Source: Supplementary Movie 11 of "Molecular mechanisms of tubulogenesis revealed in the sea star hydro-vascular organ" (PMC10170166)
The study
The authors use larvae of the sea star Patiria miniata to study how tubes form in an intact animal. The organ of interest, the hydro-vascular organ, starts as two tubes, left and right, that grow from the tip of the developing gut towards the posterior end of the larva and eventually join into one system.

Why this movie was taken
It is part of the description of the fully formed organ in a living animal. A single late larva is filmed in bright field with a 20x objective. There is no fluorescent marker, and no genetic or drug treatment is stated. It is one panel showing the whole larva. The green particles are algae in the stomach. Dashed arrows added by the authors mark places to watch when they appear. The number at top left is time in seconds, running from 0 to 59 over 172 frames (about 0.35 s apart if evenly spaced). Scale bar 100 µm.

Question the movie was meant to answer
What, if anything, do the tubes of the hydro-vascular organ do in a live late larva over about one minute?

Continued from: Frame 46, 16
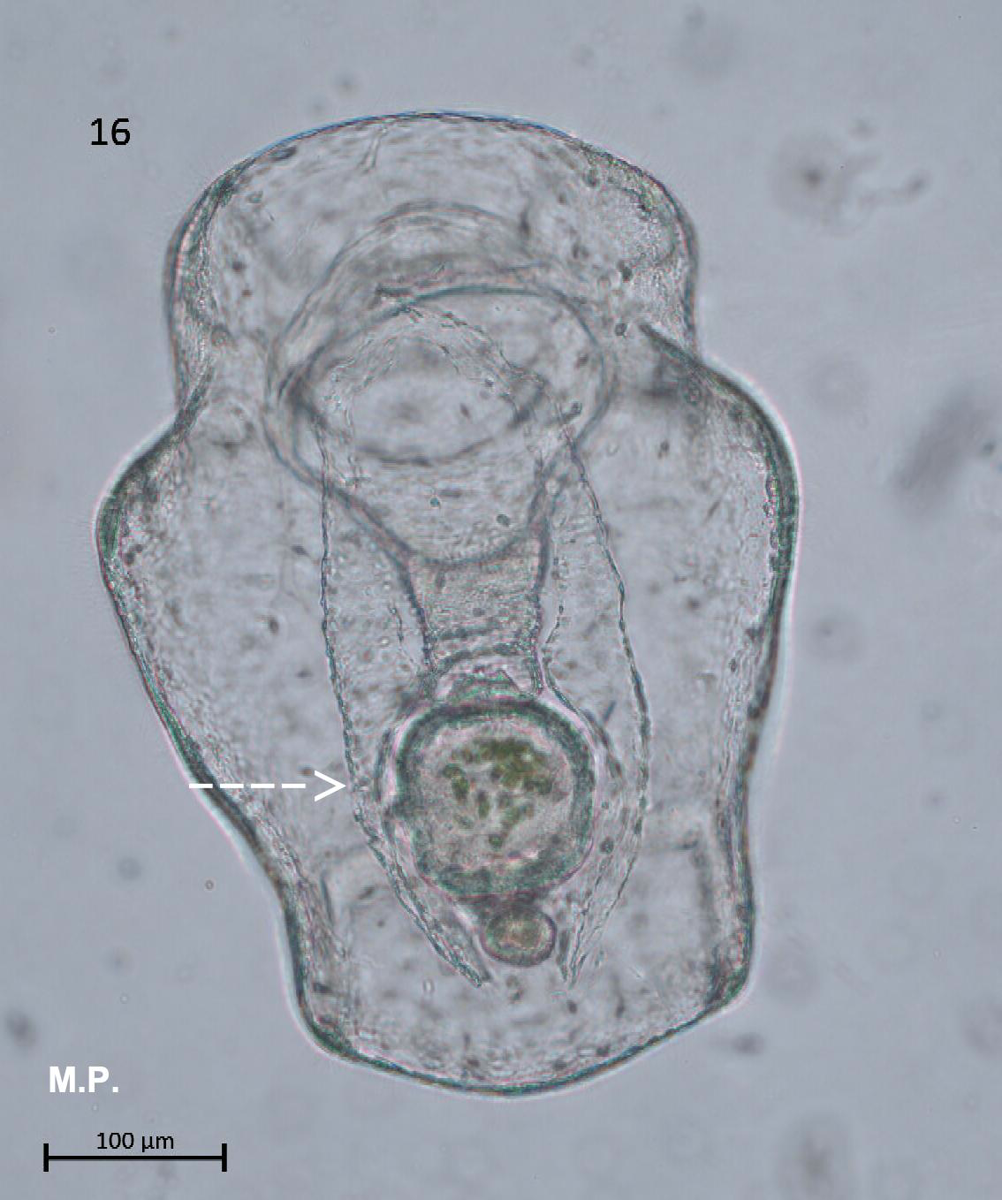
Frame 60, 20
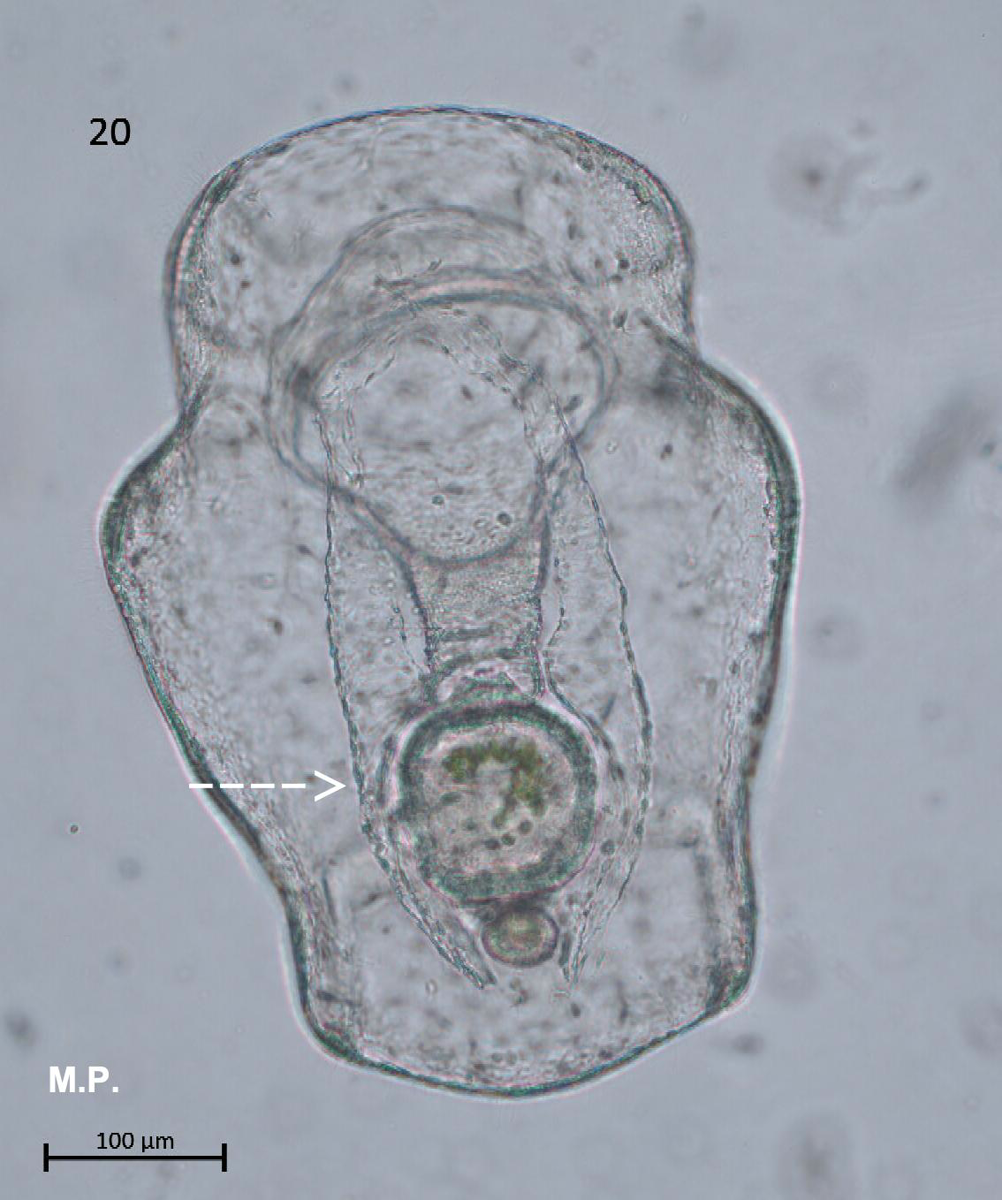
The anterior end of the larva finishes relaxing, and the marked tube lengthens again with it. By about 18 seconds the arch stands out as a broad, beaded double wall curving over the mouth, and it then holds that shape. The front of the body extends only another 3 µm. This fits epithelium returning to its resting curve as muscle tension fades, but the lower mouth rim blurs and the upper rim thickens over the same time, so the oral region has probably also tilted in depth. That tilt may exaggerate the arch's recovery and prevents a reliable measure of mouth opening.

Over these four seconds the marked tube loses about 5-6 µm of shortening: its wall beside the stomach slides 3-4 µm rearward and its wall beside the oesophagus creeps forward. The twitch therefore rises within a second or two but relaxes over several seconds, as expected for muscle recoiling slowly in a soft tube. The wall also comes about 2 µm nearer the stomach, losing its outward bow.

The algae gather into a hooked band at the oesophageal side of a still round stomach, consistent with continued stirring.

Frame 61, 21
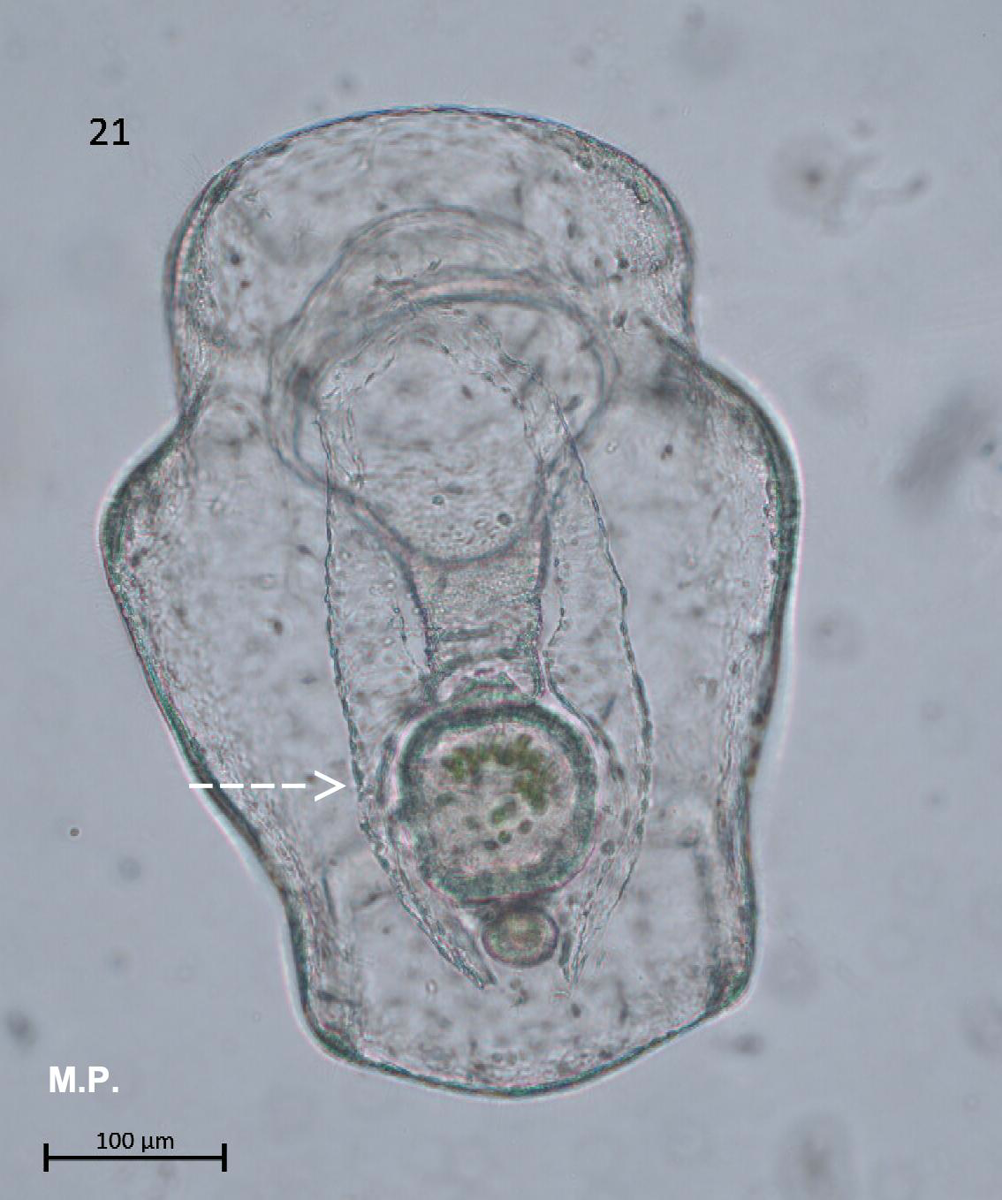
The marked tube begins a small twitch, while the rest of the larva is still. In this single frame step its outer wall beside the oesophagus slides about 0.7 µm rearward and its wall beside the stomach about 0.5 µm toward the head, while the opposite tube, the stomach and the body edge move no more than about 0.1 µm. The shift is tiny, but it has the same converging pattern as the earlier twitches and is far above the jitter of the preceding frames.

The oesophagus keeps its width and the fine bands across its lower end, so no swallowing wave is pushing on the tube; the movement must start in the tube itself. Its lumen stays open, as lengthwise shortening would allow.

The algae also move. The trailing end of their hook breaks away as a separate clump, shifting several micrometres inside an unchanged stomach wall. With the body and gut wall this still, the stirring cannot come from larval movement or a visible squeeze, which strengthens the case for ciliary flow, though the cilia are not resolved.

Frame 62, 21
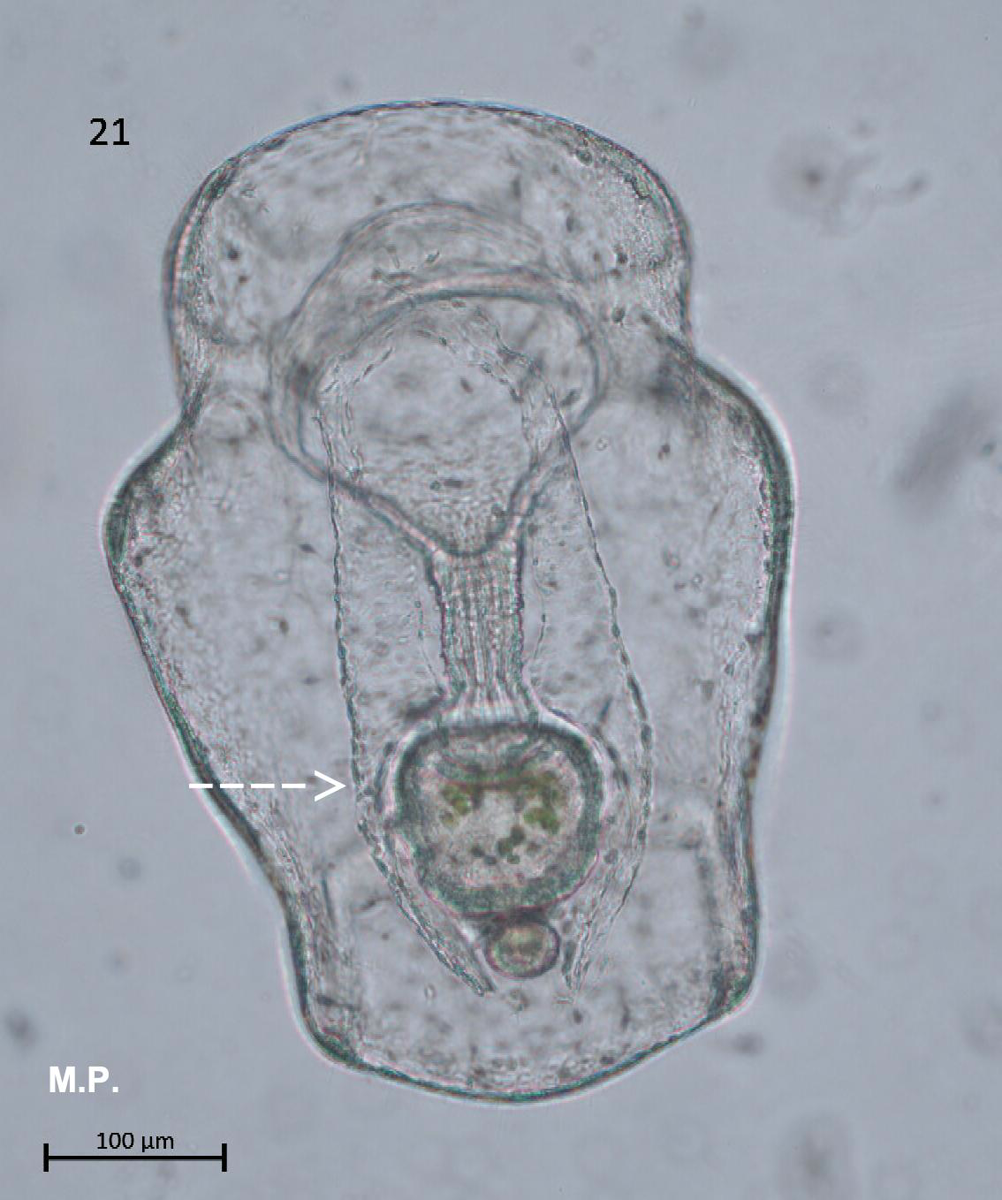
The larva makes what looks like a swallow, and the whole body changes shape with it. In about a third of a second the oesophagus narrows from about 63 to 42 µm. Its lining gathers into lengthwise folds while its funnel-shaped entrance tightens into a V, as expected when circular muscle shortens around a soft epithelium. In another sea star, muscle around the oesophagus is known to produce strong peristalsis (PMC8427176); no distinct bolus is visible here.

At the same moment the front of the body moves forward and the posterior end rearward by about 3 µm each, and the body narrows by about 4 µm. A squeezed oesophagus would lengthen, so it may push the body out along its axis. The stomach and intestine shift 6-7 µm rearward. A curved lip bulges into the stomach above two clumps of algae, so here flow from cilia alone cannot explain the rearrangement.

Both tubes' outer walls move 4-6 µm inward beside the oesophagus, but the gut retreats 8-9 µm, so the space on each side widens slightly. The symmetry suggests passive following; it hides any twitch in the marked tube.

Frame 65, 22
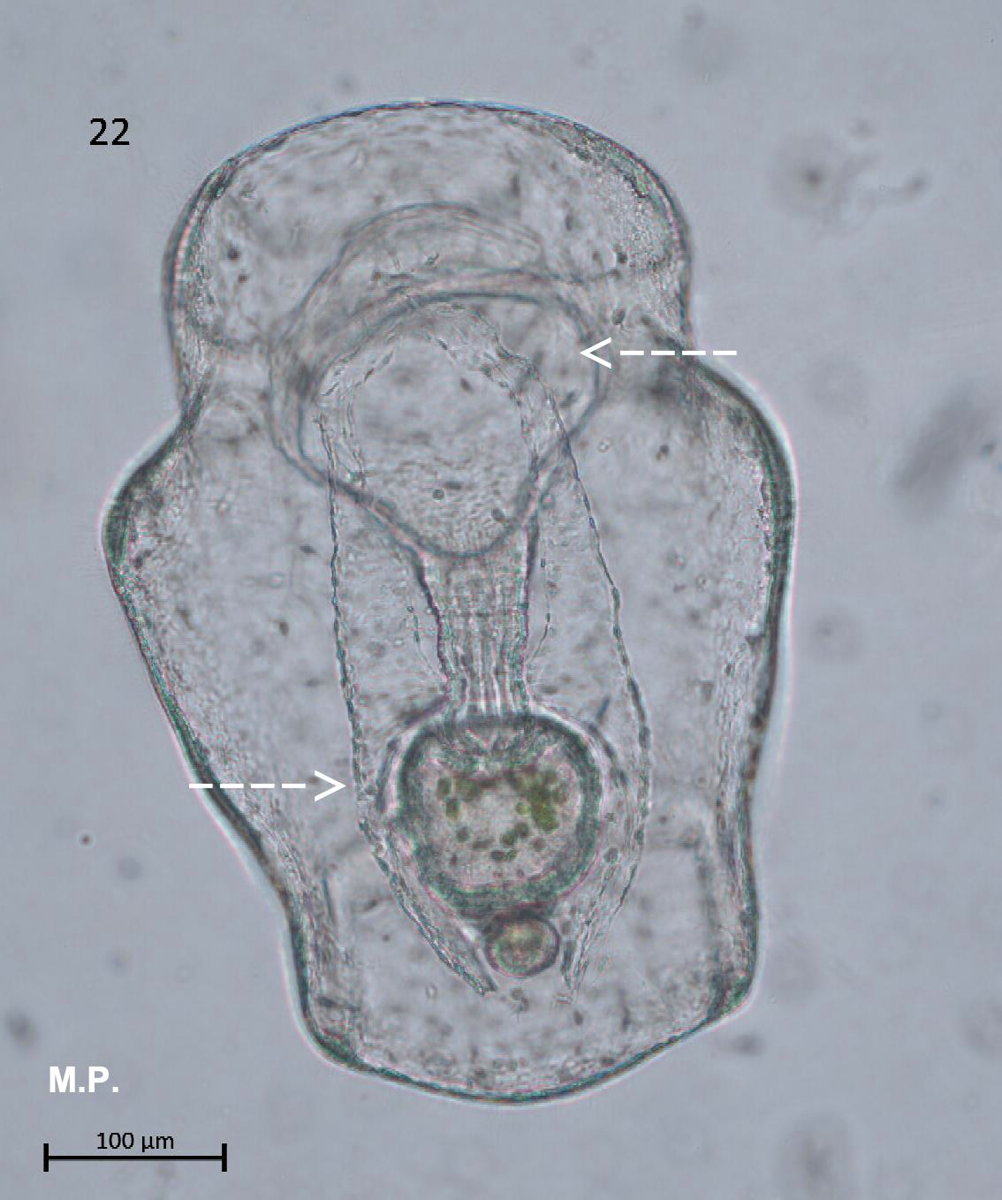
The swallow passes its peak and relaxes from the mouth end first, which supports a travelling muscle wave rather than a uniform squeeze. The oesophagus tightens further to about 35-40 µm with its entrance a sharp V. Its upper end then reopens to nearly 60 µm, while the part next to the stomach stays near 40 µm with its lengthwise folds. This order suggests circular muscle contracting and releasing in sequence, which would push contents inward and limit backflow. The body follows: at the peak it is about 12 µm longer and 9-10 µm narrower than before the swallow, and by the end of the interval roughly half of this has recoiled.

At the stomach entrance the inward-bulging lip collapses into a puckered fold, probably a valve or sphincter closing; in another sea star larva the strongest muscle staining lies there (PMC8427176). The algae ring a clear centre, and I see no bolus arriving.

The tubes' outer walls first come in another 3 µm, then move back out by 4-5 µm on both sides, again passively. A second arrow now marks the anterior end of the opposite tube beside the mouth corner, where the wall is kinked.

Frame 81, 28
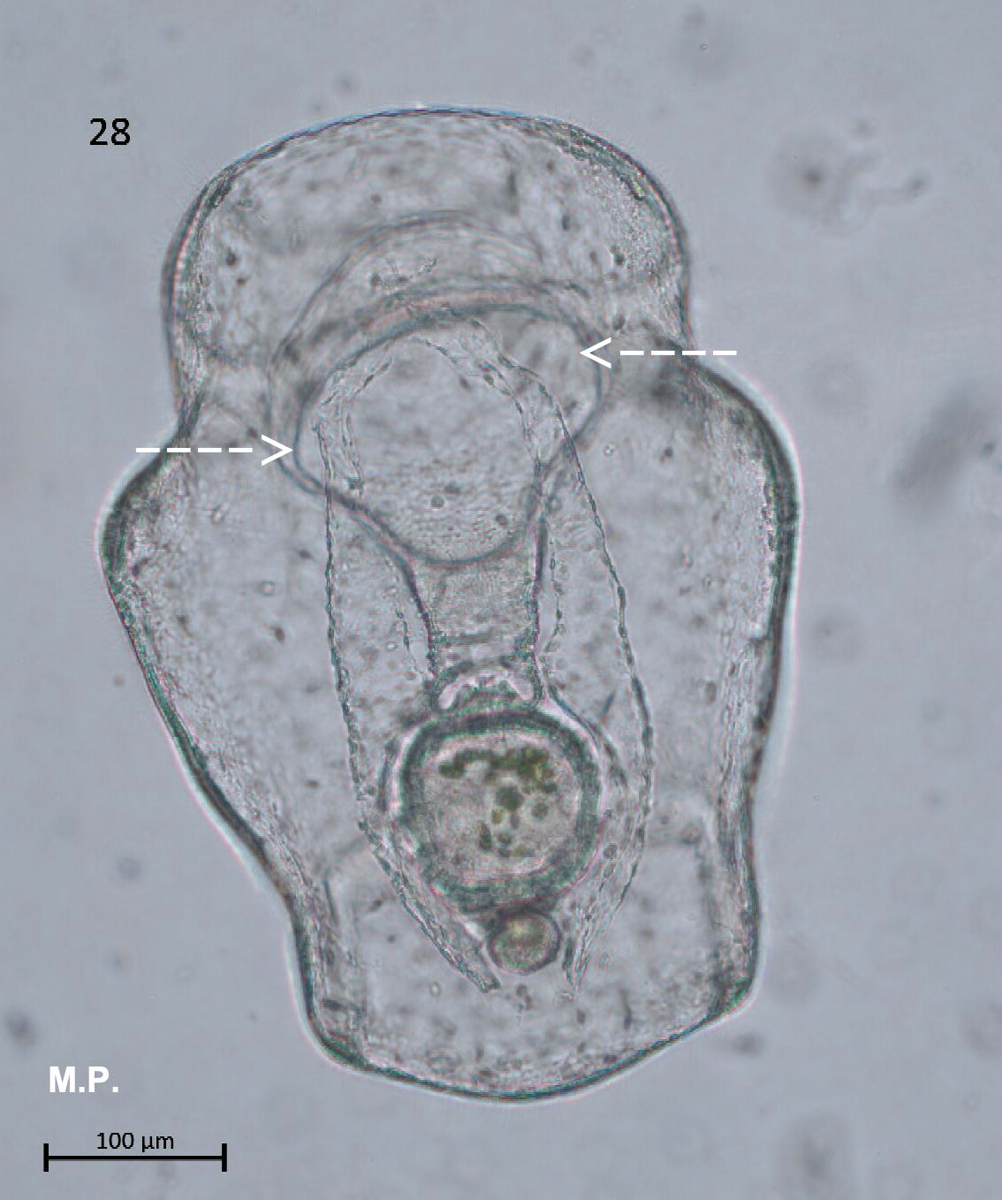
Once the swallow has ended, both tubes move on their own. By 23 seconds the oesophagus has reopened to nearly 60 µm, its folds are gone, the puckered fold has withdrawn from the stomach, and the body has recoiled to its earlier length. This completes the mouth-to-stomach order of release.

With the gut quiet, the opposite tube's wall beside the oesophagus creeps 2-3 µm toward the mouth corner until about 26 seconds, while the shoulder of its arch moves about 2 µm rearward. This slow convergence near the second arrow is probably a local lengthwise shortening, although recoil from the swallow may add to it; the wall then starts to slip back.

At about 26 seconds the marked tube twitches sharply. Within two seconds its upper wall slides about 3 µm rearward and its wall beside the stomach about 3 µm headward, bowing outward by 2 µm. Stomach, tube tip and posterior body stay within a micrometre, so this roughly 5% shortening arises in the tube.

Neither lumen narrows. The algae slowly close the clear centre. Arrows now mark both mouth corners.

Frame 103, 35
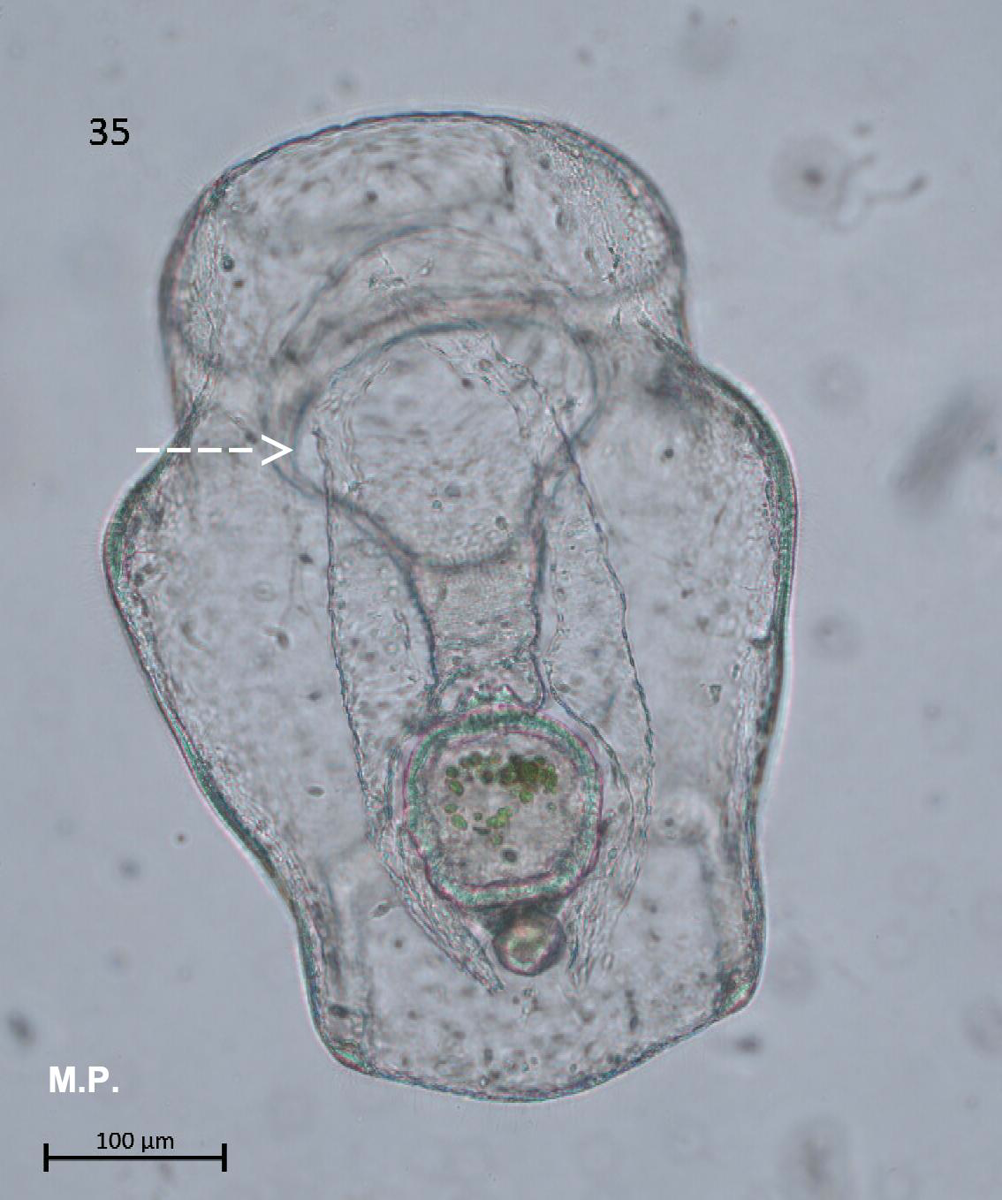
The marked tube relaxes, twitches again and relaxes once more while the gut makes no swallow. From 28 to 30 seconds it regains 3-4 µm of length. At about 30.5 seconds its wall beside the oesophagus again slides 2-3 µm rearward and its wall beside the stomach about 2 µm headward, shortening it by 4-5 µm over two seconds. Its end near the arrowed mouth corner is also drawn rearward and outward by 1-2 µm. The opposite tube, stomach and posterior body hardly move. By the end most of this shortening has faded. The gap from the previous twitch is about 4.5 seconds, so one tube can contract repeatedly without a swallow.

The anterior end of the larva only creeps: the front of the body draws back about 2 µm over seven seconds, too slowly to call a new pull. The focal plane changes in the last second or two, so the paler, crisper stomach wall is not real thinning.

Algae near the oesophageal side thicken into a band, then break into clumps inside a round stomach, again favouring ciliary flow over squeezing. Neither tube lumen narrows.

